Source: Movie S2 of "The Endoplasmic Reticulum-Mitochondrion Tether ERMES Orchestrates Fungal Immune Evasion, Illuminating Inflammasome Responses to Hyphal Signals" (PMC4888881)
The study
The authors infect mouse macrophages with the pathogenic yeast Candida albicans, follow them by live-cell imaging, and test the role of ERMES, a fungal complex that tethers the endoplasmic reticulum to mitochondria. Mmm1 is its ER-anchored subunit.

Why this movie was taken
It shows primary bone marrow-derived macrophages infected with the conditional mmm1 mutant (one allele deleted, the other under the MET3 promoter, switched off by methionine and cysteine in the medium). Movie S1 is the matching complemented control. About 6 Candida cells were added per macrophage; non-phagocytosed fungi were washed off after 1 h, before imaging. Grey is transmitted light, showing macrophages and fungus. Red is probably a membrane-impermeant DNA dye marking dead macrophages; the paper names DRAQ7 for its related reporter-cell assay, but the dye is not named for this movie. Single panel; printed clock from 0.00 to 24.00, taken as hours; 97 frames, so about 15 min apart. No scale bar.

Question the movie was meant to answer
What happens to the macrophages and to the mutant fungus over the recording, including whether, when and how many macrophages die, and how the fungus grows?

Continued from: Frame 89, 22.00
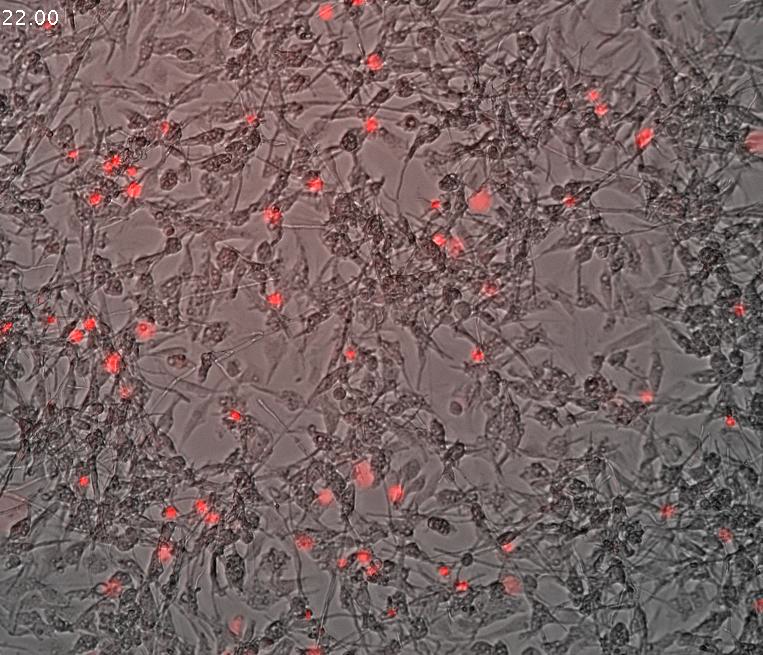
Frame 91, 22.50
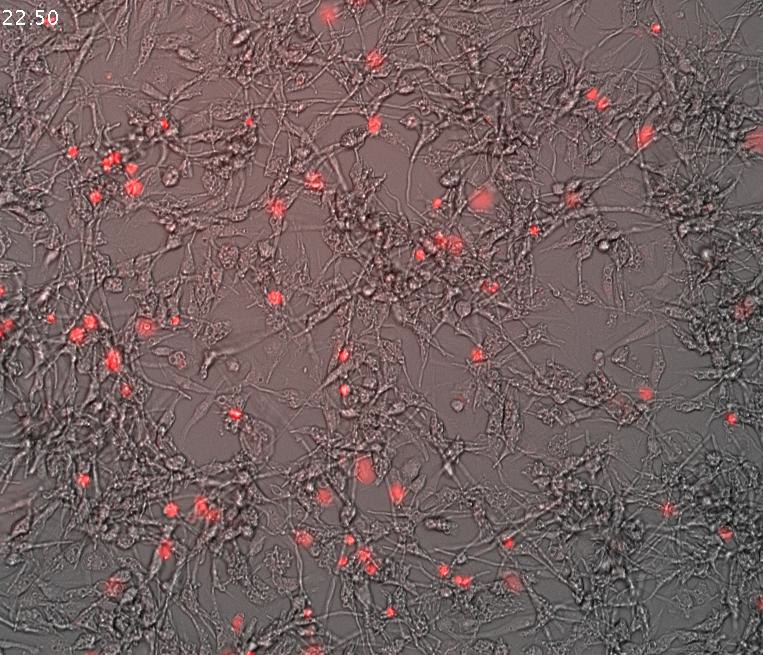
Macrophage death has picked up again after the brief lull, still cell by cell. About six macrophages or remnants newly take up dye in half an hour, bringing the visible total to the mid sixties. The clearest is a round, refractile macrophage below the central mesh that had stayed rounded and dye-free since at least 17.25. It is faintly positive at 22.25 and strongly so at 22.50, so this cell detached or contracted about five hours before its membrane failed, which is slow for pyroptosis and fits prolonged stress better.

Another signal, right of the central mesh, appears by 22.25, and one near the upper right is faint then and stronger by 22.50. Because the focal plane was unchanged from 22.00 to 22.25, those first uptakes are probably real membrane failures. Others seen only at 22.50, in the central mesh and in open ground to its left, could have been hidden by defocus. The sites are dispersed, which fits a layer-wide stress such as nutrient loss, although delayed pyroptosis remains possible.

With focus restored, most macrophages again look spread, vacuolated and dye-excluding, confirming that they had not rounded up. The straight rods across open ground blur away, so these probable hyphae lie at another height, and growth judged from one plane is underestimated.

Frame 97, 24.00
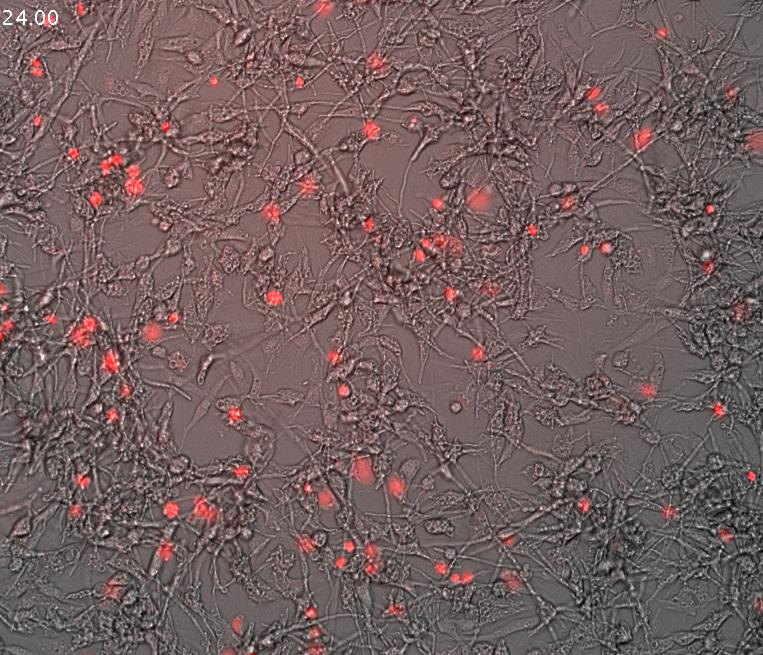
Macrophage death accelerates again as the recording ends: in 90 minutes nearly twenty macrophages or remnants newly take up dye, lifting the visible total to around eighty-five. The deaths are staggered and widespread. One in the lower-left mesh is positive by 23.00, others along the left margin by 23.25, and several on the right by 23.75. A round, refractile macrophage right of the central mesh, rounded and dye-free since about 16.00, still excludes dye at 23.50 but is positive at 23.75, with a second signal beside it. It is the second cell in this field to stay round for hours before lysis, so rounding can mark long-lasting stress that ends in membrane failure.

Hyphae advance little in this plane, so accumulated stress, probably including nutrient loss, explains the rise better than fresh piercing. Delayed pyroptosis remains possible.

Most macrophages still exclude dye at 24 hours. MMM1-repressed Candida thus filamented and built a network, yet host death stayed gradual until a late, incomplete rise. Weaker fungal metabolism or growth could explain this, but only the complemented control can show whether killing was reduced.

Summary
Macrophages carrying MMM1-repressed Candida face a fungus that filaments from within their layer, while dye uptake reports loss of their membrane integrity. During the first hour many round macrophages spread and crawl, and only about thirty-five dye-positive signals lie among many hundreds of cells. Probable short hyphae appear by 1.75 and lengthen by 2.75. Filamentation is clear by 4.75, and the hyphae merge into meshes by 8.50 to 10.25. Outward spread then slows from about 13.25 without stopping, since one hypha still crosses an open lane between 16.75 and 18.00, and hyphae outside the focal plane are missed.

Macrophages die singly. The visible total reaches about sixty by 4.75, then falls to about 35 at 16.25 as corpses fade and disperse. Death rises modestly by 19.25, accelerates in local clusters by 21.25, and reaches about eighty-five visible signals at 24.00. Most macrophages still exclude dye. Residual Mmm1 probably supports early growth. Glucose depletion or accumulated damage could drive the late rise, but neither is measured here.

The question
The mutant fungus filaments and builds a network: hyphae are probable at 2.75, clear at 4.75 and extensive at 10.25. Its spread later slows, but one focal plane cannot establish arrest. Macrophage death is a trickle, then a late, incomplete rise (19.25 to 24.00). Cumulative death exceeds the visible count, because earlier corpses disappear, and I cannot give an exact percentage.

The complemented control (Movie S1) behaves very differently. Its dye-positive signals go from about 60 to 125 by 2.00 to 2.50, dip to about 95, then climb steeply from 8.00. They pass half of the final level between 9.00 and 9.50 and level off near 650 by about 12.50, when almost the whole field appears dead. By 11.25 small yeast-like cells and filaments carpet the control field; no such carpet forms with the mutant. The mutant field therefore lacks the rapid second wave, and has only about an eighth as many signals at 24.00. This fits reduced killing and reduced fungal overgrowth when MMM1 is off. It is one field per strain, the control starts with more dye-positive cells, and its focus shifts, so the size of the difference is approximate. In earlier work with other Candida strains, the first wave is NLRP3-dependent pyroptosis and the second glucose starvation (PMC7433900). The mutant may consume glucose too slowly to trigger the second wave on time, but neither movie shows how the macrophages die.

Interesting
1. Many vacuolated macrophages exclude dye for hours among hyphae (4.75 to 24.00). This could mean that contact, or even piercing, is tolerated through membrane repair. Persistence is well supported; repair is a guess. Membrane and hyphal labels with calcium imaging, with and without repair inhibitors, would test it.

2. Dye-positive corpses shrink, smear or vanish, some against living macrophages (2.75, 8.50, 16.25). Survivors may still clear the dead during infection. Loss of signal is certain; engulfment is only probable, since DNA decay or defocus looks similar. Labelled corpses with a phagosomal pH sensor, plus actin inhibition, would distinguish these.

3. Some late deaths have a long visible prelude. One macrophage stays round and dye-free from at least 17.25 until 22.25, another from about 16.00 until 23.75, and a lumpy one in open ground deteriorates for hours before dye enters its remains (20.75). Other late deaths cluster in the upper-left mesh (19.50 to 21.00). Slow energy loss, perhaps shared between neighbours, fits this better than sudden pyroptosis, but three cells are few and the clustering needs spatial statistics across replicates. Glucose and ATP sensors, glucose refeeding, and caspase-1- or gasdermin D-deficient macrophages would test the causes.

